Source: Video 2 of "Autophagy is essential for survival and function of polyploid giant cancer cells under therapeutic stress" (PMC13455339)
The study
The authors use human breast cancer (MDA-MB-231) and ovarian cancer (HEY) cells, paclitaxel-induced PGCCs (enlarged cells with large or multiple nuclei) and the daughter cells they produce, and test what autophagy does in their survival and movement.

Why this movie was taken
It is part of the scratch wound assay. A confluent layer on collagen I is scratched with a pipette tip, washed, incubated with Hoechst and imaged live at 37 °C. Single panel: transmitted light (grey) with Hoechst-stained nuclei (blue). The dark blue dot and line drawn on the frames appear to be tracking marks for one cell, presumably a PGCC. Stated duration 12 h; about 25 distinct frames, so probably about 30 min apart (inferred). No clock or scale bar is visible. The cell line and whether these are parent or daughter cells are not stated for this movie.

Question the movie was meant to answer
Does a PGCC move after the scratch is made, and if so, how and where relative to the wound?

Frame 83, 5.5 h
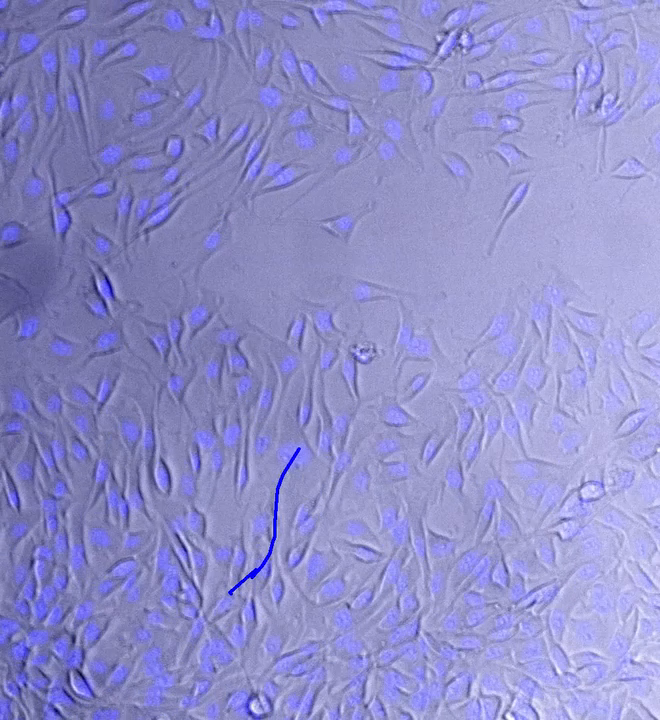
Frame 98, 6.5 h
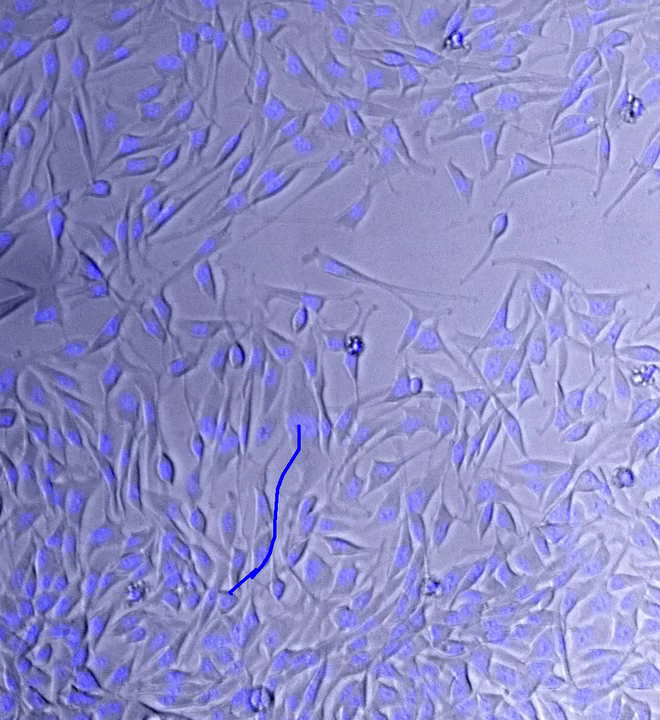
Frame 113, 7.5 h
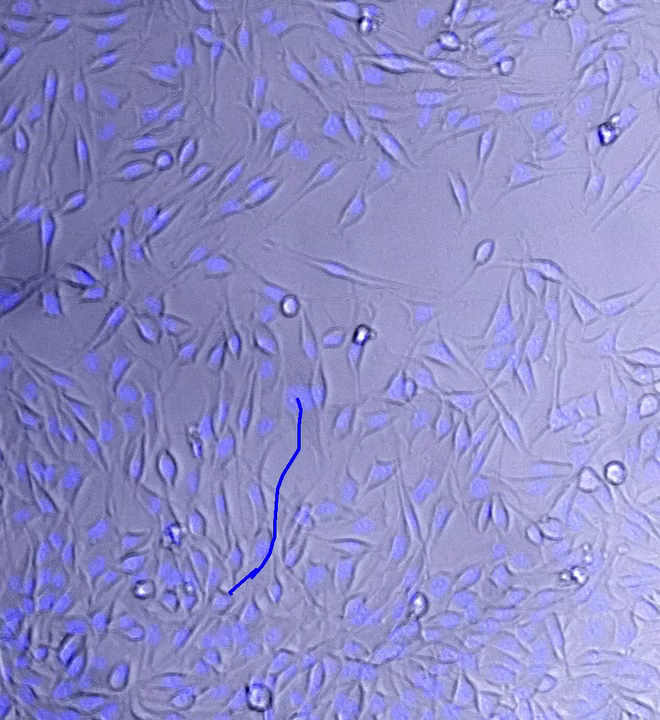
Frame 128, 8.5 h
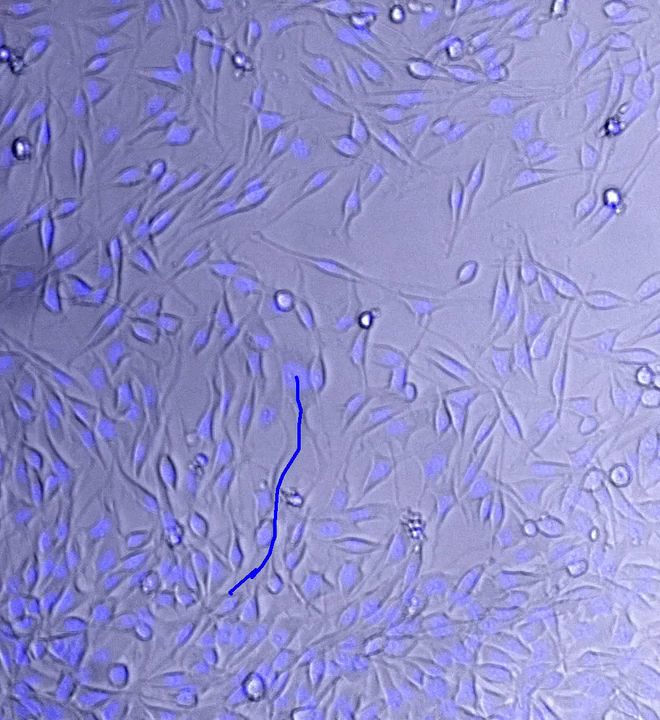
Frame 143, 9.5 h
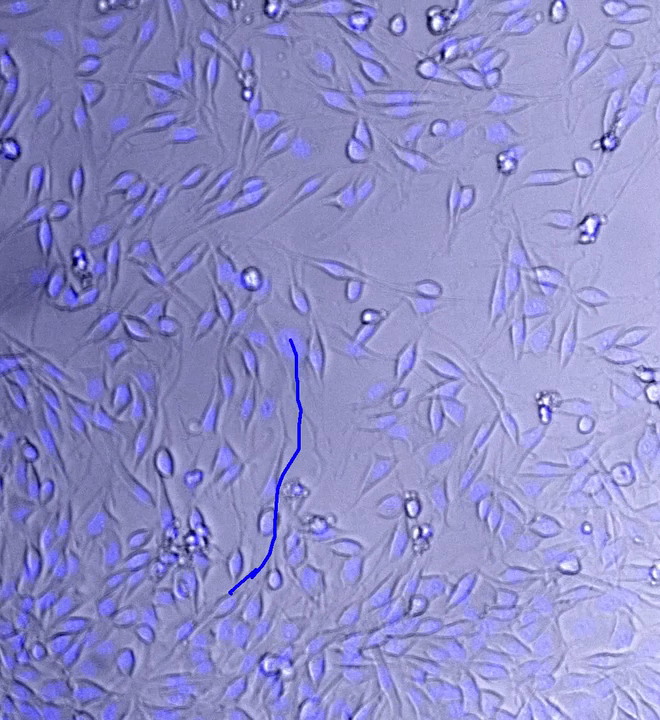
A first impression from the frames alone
One cell appears to round, bleb, condense, smooth over and become teardrop-shaped in about 7 h: a candidate recovery from an apoptosis-like state. Seen: a cell rounds at about 5.1 h, is blebbed by 5.5 h, becomes a dark compact clump at 6.5-7.5 h, and turns into bright smooth lobes near 8.2 h. It is round at 8.5-9.5 h and teardrop-shaped by 10.6-12 h. It shifts so little between successive images that it can be followed as one object. The notes describe parts of this sequence but never join them into one history. Established: cells can survive early or even caspase-positive apoptosis (anastasis), and blebbing also occurs in failed mitosis and in blebbing motility. Inference: the sequence is probably reversible blebbing in a stressed or drug-exposed cell. If so, counting blebs in this assay overestimates death. Swelling during secondary necrosis, or another cell moving into the same place, is still possible.

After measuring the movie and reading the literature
"Recovering" cell is a ball on a neighbour
A cell at a scratch edge that seemed to die and then regain a teardrop shape is really two cells: a ball that blebbed, shrank and smoothed but did not spread again in 12 h, touching a separate spindle-shaped neighbour whose body supplies the "teardrop".

The first reader saw a cell at the lower wound margin round up, bleb, condense, smooth over and end as a teardrop, and proposed recovery from an apoptosis-like state. No viability dye, caspase reporter or depth series exists, so death and engulfment cannot be tested. What can be tested is whether one cell has this history. It does not.

The early part is real. The movie has 25 distinct images, about 30 min apart. A flat cell is rounded at 5.1 h, blebbed at 5.5-6 h, a dark clump at 6.5 h, then a bright compact body that loses its last bleb and becomes a smooth sphere by 10.5 h.

The teardrop belongs to two cells. A spindle-shaped neighbour with its own nucleus is already 35 px away when the first cell rounds. It comes within 12 px at 6.5-7 h, and at 8.5-9 h the two are 25-31 px apart with background Hoechst between them. In the last two hours they sit 12-14 px apart. The blunt end is the ball; the pointed end is the neighbour.

I followed eight hand-picked blebbed bodies, this one included. None of the eight clearly became a spread cell again: five were compact, clumped or round at 12 h, two were lost in a cluster of corpses, and one was ambiguous, with an angular outline for two images before ending as a pale swollen ball. One other body showed the same sequence, a smooth bright ball against a neighbour's nucleus, and then shrank to a broken remnant. These were not a random sample and give no rate. Automatic detection failed.

Ordinary death with the remnant touching, lying on or taken up by a neighbour fits best. That the ball is dead is inferred; the cause is untested. Against close attachment, the step-by-step movements of ball and neighbour were not correlated (r = 0.15 and -0.03), so only proximity and overlap are shown.

The paper scores wound area and giant cells in the gap and uses TUNEL on fixed cells. It does not report this event or count blebs, so the warning about overestimated death has no target. The other three movies could not test it.

Living cells holding and ingesting dead ones after a scratch is known (PMC3312890), and uptake of dead cells by ordinary cells is general (PMC6695441). Recovery as reviewed restores near-normal shape (PMC5655817), which this ball did not do. The proposed recovery is a tracking error caused by overlap. Nothing new remains.

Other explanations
1) Recovery from an apoptosis-like state by the ball itself: about 3%. For: blebs disappear and the surface smooths; no death marker. Against: it stays small, round and bright to the end, and the 'tail' has its own nucleus. Body G is the nearest thing to a changed outline elsewhere, but it ends round, pale and swollen. 2) The clump leaves and another cell takes its place: about 4%. Against: ball steps are 13 px or less per image; the 30 min gaps do not fully exclude it. 3) Engulfment by the neighbour, a sub-case of the best account: about 30%. For: shared outline and fixed 12-14 px spacing at 151-180. Against: separated to 31 px at 128, no membrane label or depth; lying on top looks the same. 4) Entosis of a live cell: under 3%, since blebbing came before close contact.

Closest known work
Nearest opened: PMC3312890, scratch-injured neural culture in which living astrocytes attach to, gather and ingest whole dead cells. Same: scratch, time-lapse, dead cell attached to a living non-professional phagocyte. Differs: astrocytes, with TEM and confocal proof of uptake; here cancer cells and no proof. PMC6695441 (opened): uptake of heat-killed cells by 21 normal lines, and cites uptake by cancer cells; differs in having no wound. PMC5655817 (opened): review of anastasis, where cells return to near-normal shape after the stress is removed; here the ball does not re-spread. Seen only as search results, not opened: PMC5310529, PMC6170572, PMC9166643, PMC12401683. Left as new: nothing established.

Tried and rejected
Automatic detection of textured objects failed: it fired on normal dense monolayer (about 40-50 objects at 1-4 h), so it gives no recovery rate; hand-following replaced it. A ninth seed (H) had no blebbed body in its window before it was lost and was not counted. Step-by-step co-movement of ball and neighbour came out negative. In the two Hoechst-only movies bright compact spots rose from 3 to 23 and 4 to 44; 6 of 26 and 23 of 59 tracks ended early and were not inspected for fading, focus or leaving, so they neither support nor exclude reversal there.

